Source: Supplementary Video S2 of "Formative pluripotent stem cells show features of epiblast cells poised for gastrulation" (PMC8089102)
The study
The authors grow mouse pluripotent stem cells in 3D Matrigel with Activin A, Fgf2 and the Wnt/β-catenin inhibitor XAV939, call the resulting lines fPSCs, and compare them with naïve embryonic stem cells and epiblast stem cells in gene expression, chromatin and ability to differentiate.

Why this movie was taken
It is part of the test of mesodermal differentiation. fPSC colonies were put through a cardiomyocyte protocol: 3 days of culture, a day in Activin A and bFgf2, then RPMI with vitamin C and B27 minus insulin, with XAV939 added back for a day. The movie is a single transmitted-light view in greyscale, with no fluorescent marker described and no labels. The dark, thick masses appear to be the differentiating colonies, with thinner cells around them. The fPSC line, exact day of filming, frame interval and scale are not stated. The file has 1440 frames.

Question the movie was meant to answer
How do the colonies behave over time under these conditions, and does any behaviour differ between regions of the field?

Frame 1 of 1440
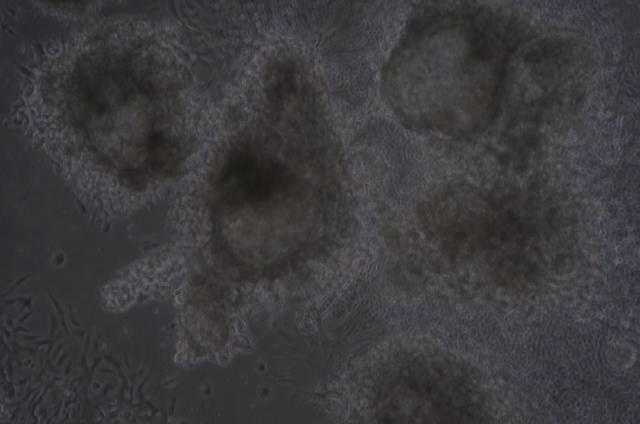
These fPSC colonies have grown into thick, multilayered tissue attached to the dish, and they are being tested for whether they can make heart muscle. In the protocol, Activin A and FGF support mesoderm formation. XAV939 then stabilises Axin and dampens Wnt/β-catenin signalling, a step that in other pluripotent cultures steers mesoderm toward a cardiac fate; omitting insulin favours the same choice. If cardiomyocytes have formed, pacemaker-like cells should depolarise spontaneously, calcium should trigger sarcomere shortening, and gap junctions should spread each beat to coupled neighbours. Separate rhythms would suggest poor coupling, while passive tissue might simply be tugged along.

At this moment the culture is clearly heterogeneous. Several masses are thick enough to block much of the light, and some enclose paler, rounded domains with darker rims, probably fluid-filled cysts or thinner tissue. Cells spread from them as a dense sheet that links neighbouring colonies, a possible mechanical and electrical bridge. A small lobe projects from the central colony into bare substrate, and isolated spindle-shaped cells, perhaps fibroblast-like or mesenchymal, lie farther away. One still cannot show contraction, and without a marker neither darkness nor shape identifies cardiomyocytes; rhythmic, repeated tissue shortening would be the functional evidence.

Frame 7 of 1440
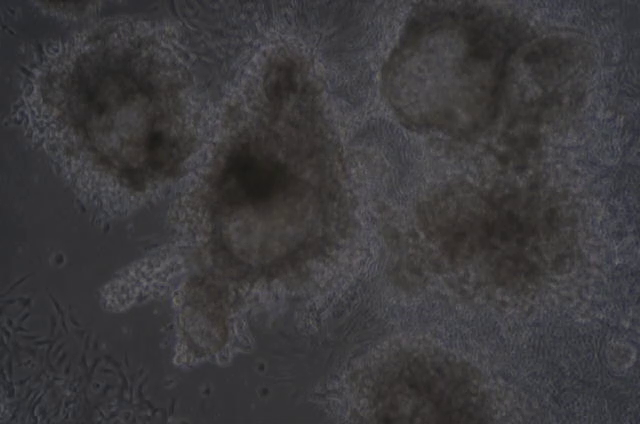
The central colony probably relaxes here from a contraction that was already under way when filming began. Its pale domain starts broad and rounded, then the rim farthest from the dense core draws inward, looks thicker and darker, and leaves a narrower, oblique outline, while the core settles slightly toward the domain. The large cyst-bearing neighbour also eases back within the first image or two, so a second region may have been caught late in a beat of its own. The dense neighbour and the isolated spindle cells stay in place, so drift of the whole field is unlikely.

If the cells are cardiomyocytes, falling calcium would let myosin release actin, and stretched matrix would return the tissue to its resting shape. The direction cannot be proved from one movement: an inward-moving rim could equally be shortening. A long stay in the narrow shape would point to rest, whereas a quick return to the broad shape would point to contraction. Non-muscle contractility also remains possible until the movement repeats.

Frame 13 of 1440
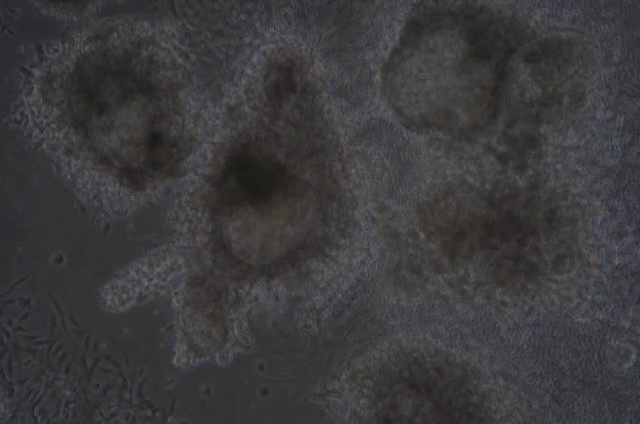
The colonies come to rest over this interval. The central colony has made most of its return already and now only settles: the rim of its pale domain creeps the last small distance inward and the dense core stays nearly in place. The large cyst-bearing neighbour settles in the same gradual way. A fast movement followed by a slowing approach to a steady shape is what elastic tissue does as muscle tension fades, so the narrow domain looks more like the resting state than like held contraction.

In resting cardiomyocytes, calcium is low and myosin is largely disengaged from actin until the next action potential. Neither calcium nor voltage is reported here, and tissue that was only nudged once would look the same. The other colonies and the surrounding cell sheet show no clear movement. Only a few distinct images separate these moments, too short a stretch to call any colony quiescent.

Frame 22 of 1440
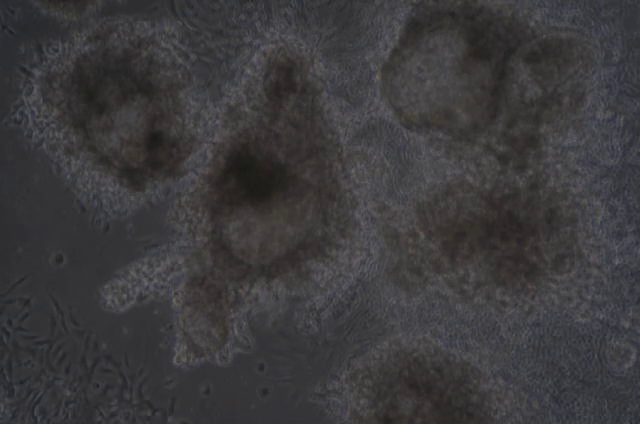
The central colony rests throughout this interval; it does not beat. Its pale domain keeps the narrow, oblique outline, the rim farthest from the core stays thick and dark, and the core does not move. The neighbouring colonies, the projecting lobe and the spindle cells are equally still.

This sustained stillness supports reading the narrow shape as the relaxed one. Muscle held contracted for several times longer than the earlier movement took would be a tetanus-like state, which heart muscle normally avoids because its long action potential and refractory period force relaxation between beats. If pacemaker-like cells are present, their membrane would be drifting toward threshold now, but nothing in a transmitted-light image reports that. A quiet stretch also cannot yet separate a pause between beats from tissue that has stopped moving.

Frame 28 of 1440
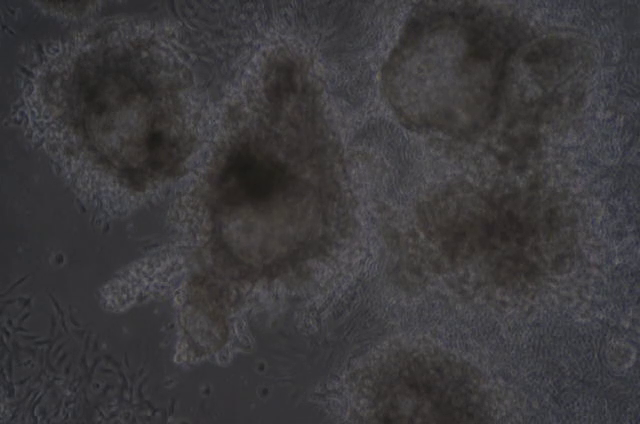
The central colony now contracts, ending its rest abruptly. After an unchanged image or two, its pale domain broadens and rounds between one distinct image and the next: the rim farthest from the core moves outward and its dark band thins, while the blunt lobe at the colony's base is drawn in toward the main mass. The dense core shifts much less. A sudden departure from a long-held shape is the likely contraction, so the broad domain marks activity and the narrow one rest.

A soft domain can widen while muscle shortens if the muscle lies in the tissue around it and pulls its wall outward. In known cardiomyocytes an action potential opens calcium channels, calcium triggers more release from the sarcoplasmic reticulum, and sarcomeres shorten within a fraction of a second; here only the movement is visible. Its speed and its return to the shape seen at the start make a beating cardiomyocyte layer the best explanation.

The neighbour bordering the bare substrate begins a faint twitch at about the same time. One coincidence does not show coupling. The cyst-bearing and dense neighbours stay still.

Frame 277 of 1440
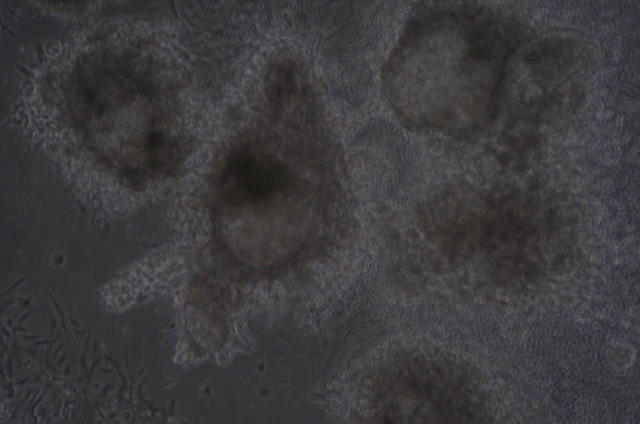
The central colony is still beating in the same pattern, which strengthens the case for working cardiomyocytes. It starts this cycle contracted, with the pale domain broad and rounded, and recoils over the next image or two. It rests with a narrower, oblique domain for most of the cycle, then contracts abruptly at the end and the domain broadens again. One cycle takes about 27 frames and the active part only a few. Brief shortening separated by longer rest suggests pacemaker-driven calcium pulses rather than steady non-muscle tension, although calcium and voltage are not measured here.

The colony's resting size and shape closely match those seen many beats earlier, so repeated contraction has caused no obvious detachment, collapse or lasting shortening. Its core moves less than its rim, so it is probably carried along.

Two neighbours are active as well. The colony bordering the bare substrate twitches weakly just after the central colony's first beat, and the colony only partly inside the field twitches midway through the central rest. Their movements are much smaller and differently timed, so they probably follow separate pacemakers. The cyst-bearing neighbour stays at rest for this whole cycle.

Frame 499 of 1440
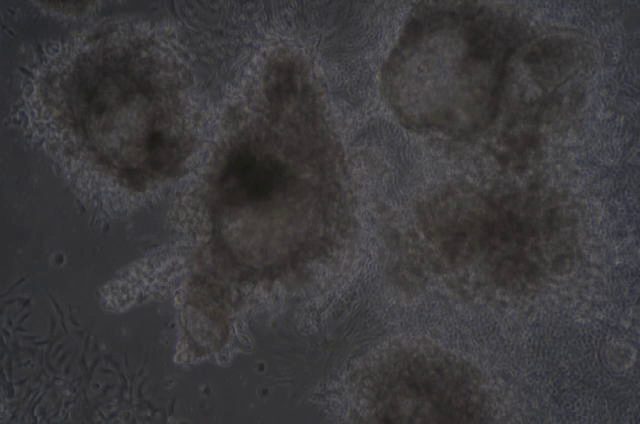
The central colony keeps beating many cycles later, so its probable cardiomyocytes are sustaining repeated excitation and recovery without visible fatigue. The pale domain is briefly broad at the start, its outer rim moves inward within an image or two, and it holds a narrow, oblique outline for most of the cycle before broadening again at the end. The tissue returns to much the same size and attachment.

The movement is not confined to one stretch of wall. During each beat the colony's apex moves toward its base, the blunt basal lobe is pulled in toward the main mass, and both shift toward the margin facing the dense neighbour, while the dense core moves least. Tissue that converges on one margin probably holds much of the contractile muscle there, and the soft domain would be stretched as a result. Calcium imaging or force measurement would be needed to prove this.

The colony only partly inside the field twitches midway through the central rest, and the one bordering the bare substrate twitches almost together with the central colony's last beat. The cyst-bearing neighbour is silent. Such mixed timing fits separate pacemakers better than one excitation wave crossing the sheet.

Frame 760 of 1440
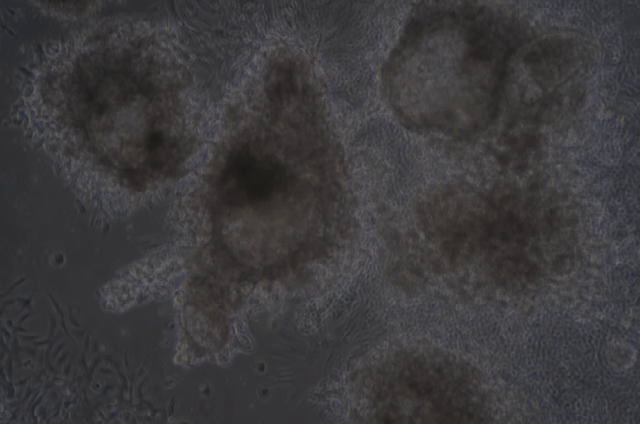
The central colony is still beating, and its resting outline, attachment and dense core match those of many cycles ago, so its probable cardiomyocytes sustain the work without visible damage. The pale domain stays narrow and oblique for most of this cycle, then broadens and rounds at the end. This again fits a long rest and a brief active phase.

The spindle cells and projecting lobe have barely changed across these cycles. Because crawling cells typically move over minutes to hours, the beats are probably much faster than that, favouring excitable muscle over slow actomyosin pulses. In immature cardiomyocytes, membrane pacemaker currents and rhythmic calcium release from internal stores can drive such beating without nerves; neither is measured here.

The cyst-bearing neighbour and the one bordering the bare substrate stay at rest throughout, although the central colony contracts beside them. A beat here therefore does not oblige them to contract, which argues against tight electrical coupling through the connecting sheet. The colony only partly inside the field may be starting a faint twitch as the interval ends.

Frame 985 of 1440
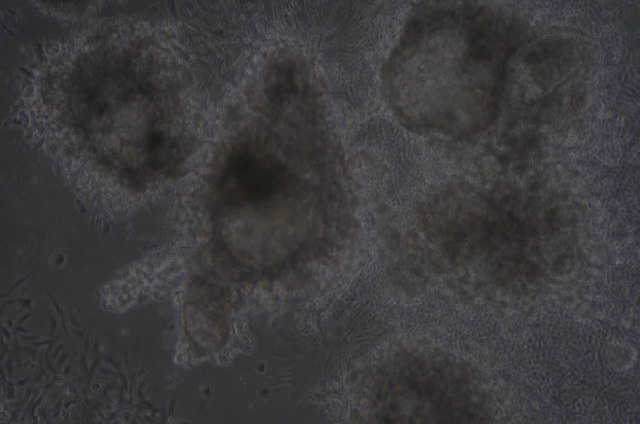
The central colony is still beating, and a second colony now contracts plainly on its own schedule. The wall of the large cyst-bearing neighbour swings inward over its pale interior for an image or two, and then recoils, while the central colony is resting. The colony bordering the bare substrate twitches weakly at almost the same moment. Because this falls between two central beats, the central colony is not simply driving them; separate pacemakers are the likeliest explanation. In cultured heart cells, unconnected cardiomyocytes also keep uncorrelated rhythms, and joining them can bring them into step (PMC3123623).

The central pale domain keeps its narrower outline through most of the cycle, then broadens over the last images while the dense core moves little. Faint creases in the domain fade as it broadens. A slack, thin wall pulled taut by muscle around it could do this, though motion blur could too.

The central outline and attachments match the earlier state, so many beats have not visibly stretched or detached it. Repeated full recovery implies that calcium removal and elastic recoil keep pace with each beat. The dense neighbour shows no rhythm.

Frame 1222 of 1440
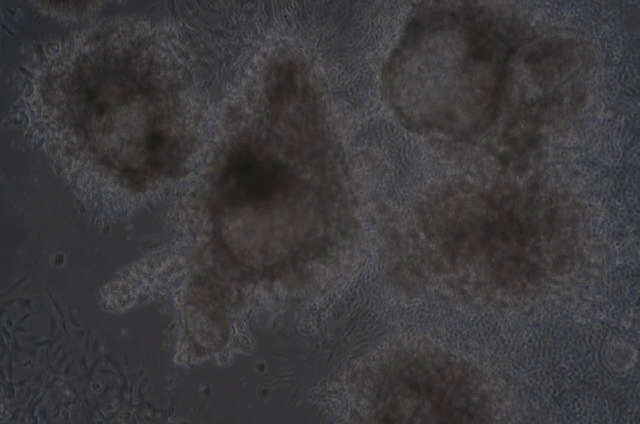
The central colony keeps beating late in the movie without visible fatigue, so its probable cardiomyocytes are still being re-excited and still recover fully between beats. The pale domain starts this cycle broad and rounded, its outer rim swings inward over the next image or two, the narrower oblique outline lasts most of the cycle, and the domain reopens abruptly at the end. That timing matches the earlier cycles.

The creases in the domain return as it narrows, persist while it stays narrow, and fade when it broadens. This fits a thin wall that slackens at rest and is pulled taut by muscle around it. Motion blur would also come back with every beat, so the repetition does not exclude it. Muscle in the wall itself could wrinkle it while shortening, but then the creases should appear in the brief active phase and not during the long rest.

The colony's resting shape and attachments are preserved. The cyst-bearing neighbour stays at rest for the whole cycle, and the colony only partly inside the field gives one weak twitch while the central colony is relaxed. Central beats are still not setting the rhythm of the others.

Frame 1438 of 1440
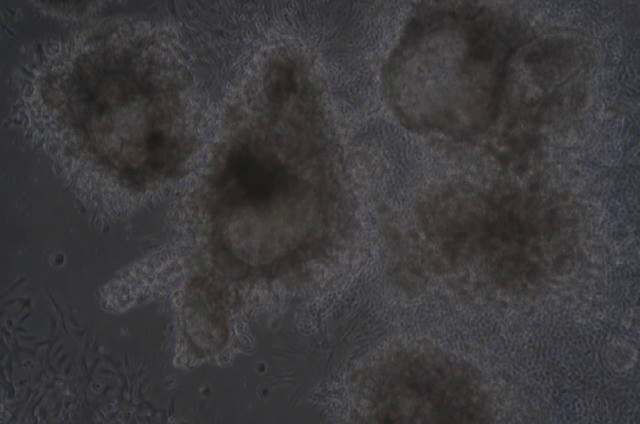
The central colony beats once more in this final stretch and ends the movie at rest. Its pale domain is narrow at first, broadens and loses its creases for an image or two, then recoils to the narrow, oblique outline it keeps to the last image. About 30 frames separate this beat from the one before, within the ordinary spacing, so the rhythm has neither stopped nor paused abnormally. The excursion is as large as early in the movie, which means that excitation, calcium removal and elastic recoil are still keeping pace.

The colony only partly inside the field gives a weak twitch near the end, after the central colony has relaxed. The cyst-bearing neighbour and the one bordering the bare substrate rest, as they often do for more than one central cycle.

Across the movie, quick, reversible, repeated movements in several colonies support functional cardiomyocytes from fPSCs. The central and cyst-bearing colonies move strongly, two others weakly, and the dense neighbour not detectably. Each active colony probably has its own pacemaker region; sarcomere markers and calcium imaging would test this.

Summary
The fPSC-derived colonies include probable cardiomyocytes that beat spontaneously. Such cells typically depolarise through pacemaker currents, raise calcium to shorten their sarcomeres, then remove calcium and relax; only the movement is visible here. The central colony is caught mid-beat at frame 1, relaxes by about frame 7, rests until about 25, and then contracts 51 more times by frame 1426. Beats come every 24–33 frames, about 28 on average, and the spacing lengthens slightly, from about 27 frames in the first half to 29 in the second. Each active phase lasts about 4–5 frames. In it, the pale domain broadens, the apex and basal lobe are drawn toward the margin facing the dense neighbour, and the core moves least. Beat size is the same in both halves, so there is no sign of fatigue or final pause.

Other colonies beat too. The cyst-bearing neighbour contracts strongly but irregularly, 25 times between frames 70 and 1402, with gaps of 33–96 frames. The colony bordering the bare substrate twitches weakly about every 61 frames, and the colony only partly inside the field about every 33 frames.

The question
Largely answered. Several colonies make repeated, quick, reversible movements, which supports functional cardiomyocytes. Regions differ in strength, rate and regularity: the central colony is strong and regular, the cyst-bearing one strong and irregular, and two others weak. The dense neighbour, distant sheet and spindle cells show no rhythm above the background, though thick tissue could hide weak beating. The beats of the four active colonies show no fixed phase relation to one another. The movie cannot give beats per minute, the fraction of cardiomyocytes, or proof of cell identity, because there is no time scale or marker. The study's calcium movie of cardiomyocyte-like cells shows transients about every 2.6 seconds, which supports excitability in such cells but does not calibrate this film.

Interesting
First, neighbouring colonies keep independent rhythms although a cell sheet connects them. The sheet beside the central colony is tugged with each beat, yet the cyst-bearing colony does not follow, so mechanical contact alone does not entrain it. Separate pacemakers with weak or absent electrical coupling are likely. In culture, a bridging fibroblast can synchronise two cardiomyocytes, but less stably than muscle-to-muscle contact (PMC3123623). Confidence in the independence is high and in its cause moderate; calcium imaging across the sheet and connexin 43 staining would test it.

Second, the central domain broadens briefly and its creases fade, then return as it narrows. During each beat tissue converges on the margin facing the dense neighbour and on the rim beyond the domain, while the domain itself expands. Contractile muscle probably lies in that margin and rim and pulls a thin, perhaps fluid-filled wall taut. I am confident in the shape change, moderately so in the site of force. Calcium imaging with sarcomere staining would show which side shortens, and blebbistatin should stop the movement.

Third, a dark, spindle-like process beside the colony bordering the bare substrate is steady for most of the movie, fades between about frames 1200 and 1350, and partly returns near the end. A cell may have shifted or changed shape, but drifting debris or focus is equally possible. Confidence is low; tracking labelled nuclei and membranes would decide.

